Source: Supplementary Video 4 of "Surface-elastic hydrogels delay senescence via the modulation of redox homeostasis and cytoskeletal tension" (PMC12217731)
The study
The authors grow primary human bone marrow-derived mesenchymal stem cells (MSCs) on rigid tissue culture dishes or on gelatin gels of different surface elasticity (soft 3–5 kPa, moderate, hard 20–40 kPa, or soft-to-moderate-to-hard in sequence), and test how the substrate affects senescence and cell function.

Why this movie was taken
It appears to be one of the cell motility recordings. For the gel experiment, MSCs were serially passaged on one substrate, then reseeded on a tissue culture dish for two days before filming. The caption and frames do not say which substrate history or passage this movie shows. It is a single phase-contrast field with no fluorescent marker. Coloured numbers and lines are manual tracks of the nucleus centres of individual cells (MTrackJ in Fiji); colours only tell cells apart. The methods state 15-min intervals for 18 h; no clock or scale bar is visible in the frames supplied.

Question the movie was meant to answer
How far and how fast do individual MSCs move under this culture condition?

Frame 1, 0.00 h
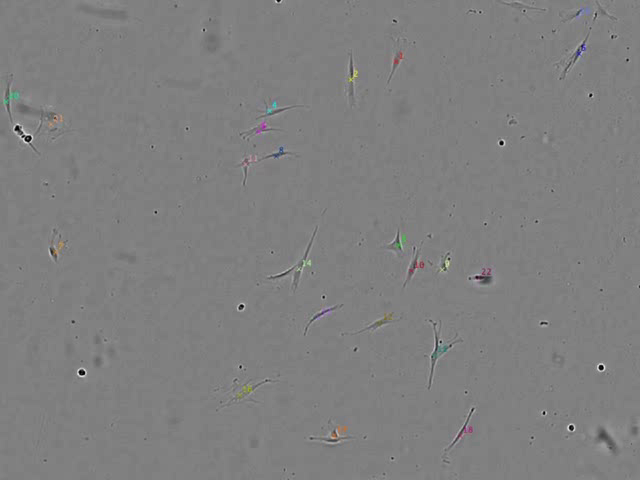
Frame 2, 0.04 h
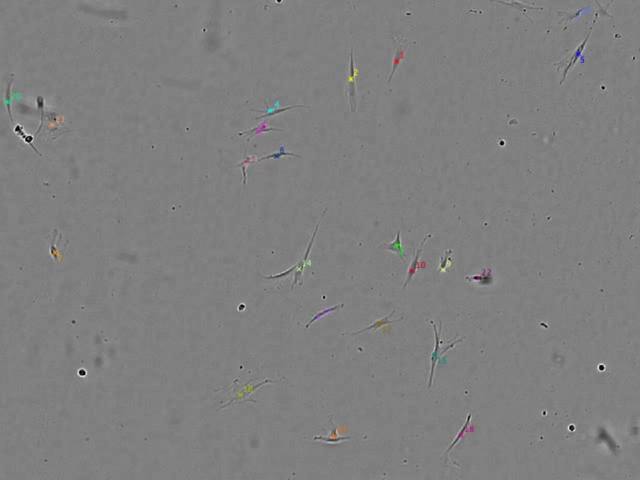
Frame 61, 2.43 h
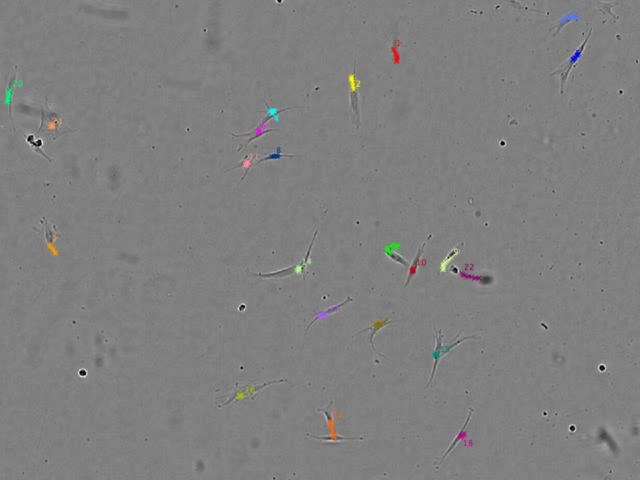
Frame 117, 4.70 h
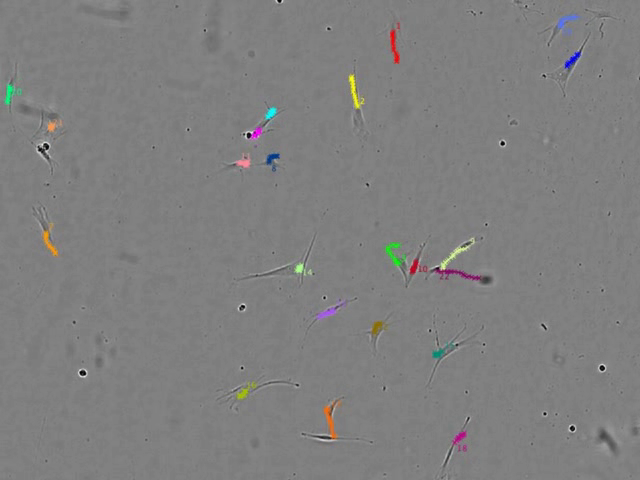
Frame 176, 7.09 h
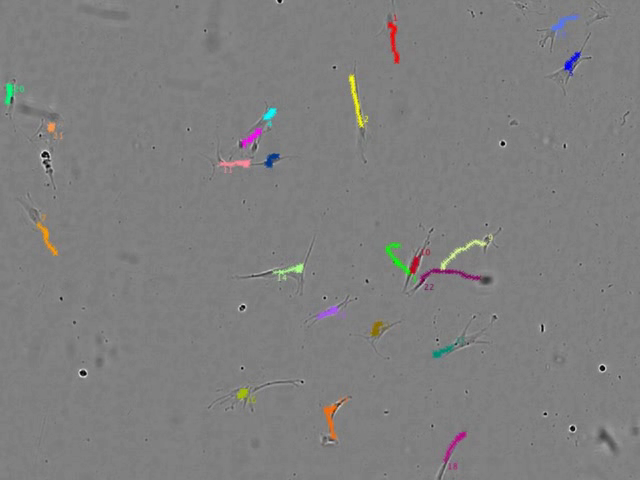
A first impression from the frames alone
Nearly static cells begin to travel only after a division-like rounding. Frames: cell 6 keeps its nucleus almost in place until it rounds at about 4.4 h, then travels steadily. Cell 8 stays put for about 9 h, rounds near 9.5 h, and afterwards its nucleus moves along a long arc. Cell 16 is static for almost 11 h, rounds, gives two bodies by 11.7 h and then moves. Cells 20, 17 and 9 were already moving beforehand, so this is not universal. Established: mitotic rounding dismantles most focal adhesions and stress fibres. Inference: division may release a deadlock between opposed adhesions and let the daughter polarise afresh. Motility and proliferation would then not be independent readouts, and mean speed would depend partly on how many cells divide. Selection and regression to the mean could give the same pattern with three cells.

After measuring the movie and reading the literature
Some still stem cells travel after they divide
Three slow human stem cells moved further after dividing, but three of five other slow cells began to travel with no division seen, so division is not required and at most goes with a modest later gain in speed whose cause is untested.

A mesenchymal stem cell stretched between two processes can sit in place for hours. The first reader saw three such cells round up and then travel, and asked whether division frees them. The tests that would settle cause (both daughters tracked, a cell-cycle block, an adhesion marker) could not be run, so mechanism is untested.

The three events are real. Cells 6, 8 and 16 round and each gives two bodies. Three-hour net displacement rises from 3.5 to 15.5, 3.3 to 10.2 and 2.4 to 18.6 px; drift is only about 2 px. Cell 16 mostly hops as the daughters part, then stops. Across all seven usable main-movie divisions, five rise (p=0.08).

The word 'only' fails. Of five initially slow controls in which no division was seen, three (14, 15, 18) later moved 18 to 27 px in three hours; two (4, 21) stayed slow. Cell 11 set off nine hours before dividing. Still, travel after a slow spell was rarer without division: 18% of undivided windows against three of four slow dividers.

I aligned 17 divisions from this movie and Videos 1 and 3. Soon after division 10 of 17 are faster, which is not significant (p=0.28; matched to undivided cells, p=0.11). At 2 to 4.5 h, 13 of 16 are faster, one is equal and two are slower; the matched comparison gives 6.1 vs 3.7 px/h (p=0.0008). That window is one of several, some matching pools held two or three cells, and the tracks rebuilt for Videos 1 and 3 were not checked by overlay. The gain appears in 7 of 8 slow and 6 of 8 moving dividers, which counts against a release special to blocked cells.

I infer a plainer account: cycling cells are livelier early after division, daughters part and respread, and only one was tracked. Support is thin. In one of two sisters judged by eye the tracked one went further (cell 8, not 16). Slowing before mitosis, a possible part of the story, was seen in only 5 of 13 cells, while 7 sped up. Regression to the mean remains a serious rival.

The paper plots proliferation and motility separately (Fig. 5; S18), and the passages read do not mention divisions. Fig. 6B-C was known only by caption. Dependence of speed on cycle phase and the one-daughter problem are in print for other cells (PMC7927118), and one study found no such dependence in random migration (PMC5997297). What remains is a caution for these three movies: track both daughters, or cut tracks at division, before comparing conditions.

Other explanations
1. Selection and regression to the mean. About 28%. For: the 3 cells were picked for being still; the early gain over matched cells is not significant (p=0.11); 3 of 5 slow undivided cells also start to travel. Against: only 18% of slow undivided windows exceed 10 px next, vs 3 of 4 slow dividers; under 1.5 px/h, 11% of undivided windows reach 3 px/h vs 3 of 5 dividers; late matched gain p=0.0008.
2. Division releases a deadlock between opposed adhesions. About 12%, untested. For: cells 8 and 16 are stretched beforehand and leave in a new direction; all 5 of the slowest dividers gain. Against: 6 of 8 moving dividers gain too; undivided cells 14, 15 and 18 start alone.
3. Other: tracking error or missed divisions in Videos 1 and 3. About 5%.
Drift is too small (about 2 px). Death or detachment is rejected for 6, 8 and 16, which leave two spread bodies.

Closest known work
Nearest opened: PMC7927118 (CellMAPtracer, passages). Same: speed differs by cycle phase in tracked single cells (RPE: 10.8 um/h in G1, 7.8 in S, 12.6 in G2/M), and it warns that many trackers continue with one daughter as the mother. Differs: not MSCs; speed is as high before division as after; a brief terminal jump, not a gain hours later.
PMC5997297 (passages opened): MDA-MB-231 cells are faster in G1 under contact guidance but show no cycle dependence in random migration, which counts against a general rule; its introduction cites conflicting reports in both directions.
PMC6447157 and PMC6131553: abstracts only, not opened.
What is left as new: only a division-aligned comparison in 17 MSC divisions, with a post hoc later gain.

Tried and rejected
First track reconstructions failed or mislabelled cells 9, 10, 16 and 17 and were redone with explicit colours. Cell 10 left out: rounding near 16.25 h is too late. Cell 17 rejected as a division. In Videos 1 and 3, cells with rounding too early, debris or doubtful tracks were left out. Video 2 candidates not confirmed. Premitotic slowing tested: 5 of 13, not supported. Six literature searches were mostly off target.

